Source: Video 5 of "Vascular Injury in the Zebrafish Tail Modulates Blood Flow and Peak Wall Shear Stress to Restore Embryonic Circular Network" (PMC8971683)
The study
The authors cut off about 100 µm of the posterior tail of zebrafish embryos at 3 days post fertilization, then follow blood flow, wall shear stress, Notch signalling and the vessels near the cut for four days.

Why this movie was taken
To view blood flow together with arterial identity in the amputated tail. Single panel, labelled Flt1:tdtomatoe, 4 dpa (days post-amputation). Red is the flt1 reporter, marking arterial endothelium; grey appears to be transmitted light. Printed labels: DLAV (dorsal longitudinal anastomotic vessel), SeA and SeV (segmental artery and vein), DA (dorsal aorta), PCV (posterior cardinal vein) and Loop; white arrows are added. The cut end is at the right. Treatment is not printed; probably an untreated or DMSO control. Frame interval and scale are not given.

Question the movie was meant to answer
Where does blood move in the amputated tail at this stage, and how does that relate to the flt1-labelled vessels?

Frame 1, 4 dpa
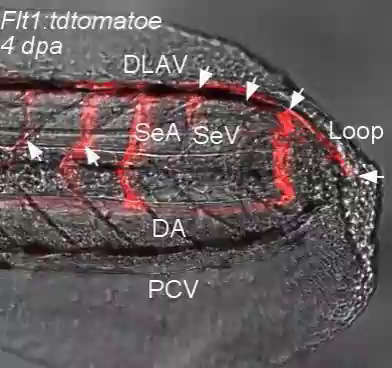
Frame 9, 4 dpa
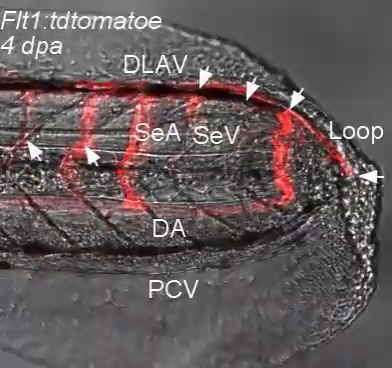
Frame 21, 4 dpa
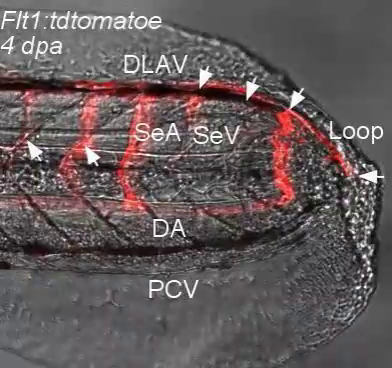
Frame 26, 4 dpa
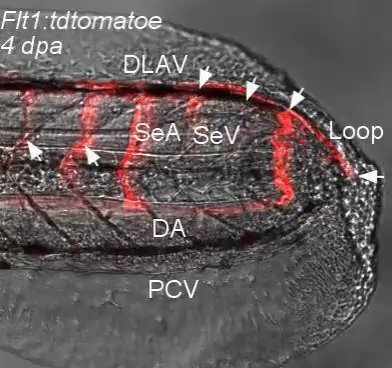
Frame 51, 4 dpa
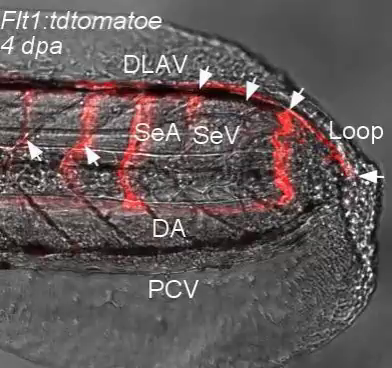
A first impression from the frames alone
An artery-to-vein label boundary lies at the wound edge in a vessel already carrying blood. The frames show flt1 label stopping abruptly at the loop's tip. My notes on the full movie (most clearly near frames 83-111 and 176-200) record cells moving ventrally from the tip and then headward into the PCV. The loop is therefore not a blind sprout: label changes from positive to negative within one perfused path. The background mentions a loop but not how its label ends. Inference: arterial-type and venous sprouts may have met and fused here, or one new vessel may have acquired two identities according to flow. Loss of label by a sharp turn out of focus is a rival explanation. Flow inside the loop's labelled upper stretch was not readable, so its supply is inferred.

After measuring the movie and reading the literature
Artery label ends partway round regrown blood loop
In one zebrafish tail regrowing after amputation, the artery marker fades out at the wound edge while blood cells move on from that point into the vein, an arrangement the authors already describe and draw.

After the tail tip is cut off, the zebrafish loses the turn by which aortic blood enters the caudal vein. By four days a new loop curves round the wound edge from the dorsal vessel to the vein. The first reader saw arterial flt1 label end at the loop's tip while blood ran on, and proposed that an arterial-type and a venous sprout had met.

What could not be shown comes first. No cell was followed from labelled into unlabelled vessel: the correlation test failed, but so did its controls in plainly flowing channel, so it says nothing either way. Direction is unresolved in the last labelled stretch and borderline at best in the upper labelled loop, although the same test finds flow under label in the last segmental artery. Supply from above is inferred.

What is seen, in one fish, is this. Label falls from 142 to 3 grey levels over about 28 pixels, a taper rather than a sharp stop, and stays low to the vein. It is stable and the frame does not drift. Flicker from moving cells appears in the last labelled pixels and continues to the vein. Beyond the label, cells move ventrally and then headward in all three segments tested.

Loss of focus is an unlikely cause, since the unlabelled channel has the loop's clearest motion. Supply from another vessel is unlikely but not excluded. The four other movies cannot repeat the finding: two precede loop closure and show no moving margin channel, and two lack the label.

The source paper already reports it. Its text says the flt1+ dorsal extension, with blood flow, anastomoses with the flt4+ vein. Figures 4, 6 and 7 draw or image this. Separated channels, in file Image_9.TIF, show two stumps at three days and one loop at four, favouring fusion over one vessel later acquiring two identities. They also correct the first reader: flt4 is continuous through the loop and some flt1 reaches the ventral stump, so this is graded arterial label in a mixed vessel rather than a clean artery-vein border. Cell origin and cause remain untested. Mixed identity under flow is also known from developing trunk vessels (PMC6294260).

What is left as new is small: where the label ends and which way cells move just beyond it, in one fish. The finding is real, its fusion reading is supported mainly by the paper's own images, and it is already in print.

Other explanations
1. Label lost because the vessel leaves the focal plane: about 10%. For: label tapers; no z-stack. Against: the unlabelled channel gives the loop's strongest motion, and a control confocal image also shows flt1 weakening toward the PCV.
2. Margin channel fed by another vessel: about 10%. For: no secure flow in the upper loop; a short moving side branch leaves the last SeA near (300,137). Against: no motion track from that branch to the tip; motion starts in the labelled tip; Supplementary Fig. 3A shows ds-red cells in the dorsal limb and tip in 1 displayed DMSO fish. Angiography would decide.
3. One new vessel re-patterned by flow without fusion: about 5% as main cause. Against: two stumps before closure in the displayed series. Later change of label after fusion is untested.
4. Display scaling or compression hides weak red: it may shift the boundary's exact position; values are stable in time, but raw data were not available. Not assigned as a separate main cause.

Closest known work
PMC8971683 (source; opened): nearest; same tail, loop, flt1+/flt4+ join and flow. Left over: only the label-end position and the flow direction just beyond it, in 1 fish.
PMC6294260 (opened in passages): in developing trunk vessels, a vessel joined to the PCV is still lined by arterial cells until venous cells migrate in from the PCV; similar mixed identity under flow, but not regeneration or a tail loop.
PMC4275597 (opened in passages): in regenerating adult fin, vein-derived tip cells build flt1-marked arteries; bears on possible origin, but a different tissue and no DLAV-PCV loop.

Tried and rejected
Lagged correlation across the label end: 0 of 5 pairs above null, but controls also 0 of 2, so uninformative. Direction in the last labelled 22 px: not above null, twice. Direction in the upper labelled loop: null to borderline. Repeated or spliced clip: no repeats, only 25-frame compression blocks. Drift: none. Other inflow to the tip: short branch near (300,137), no track to the tip. Three searches: nothing closer than the source paper.

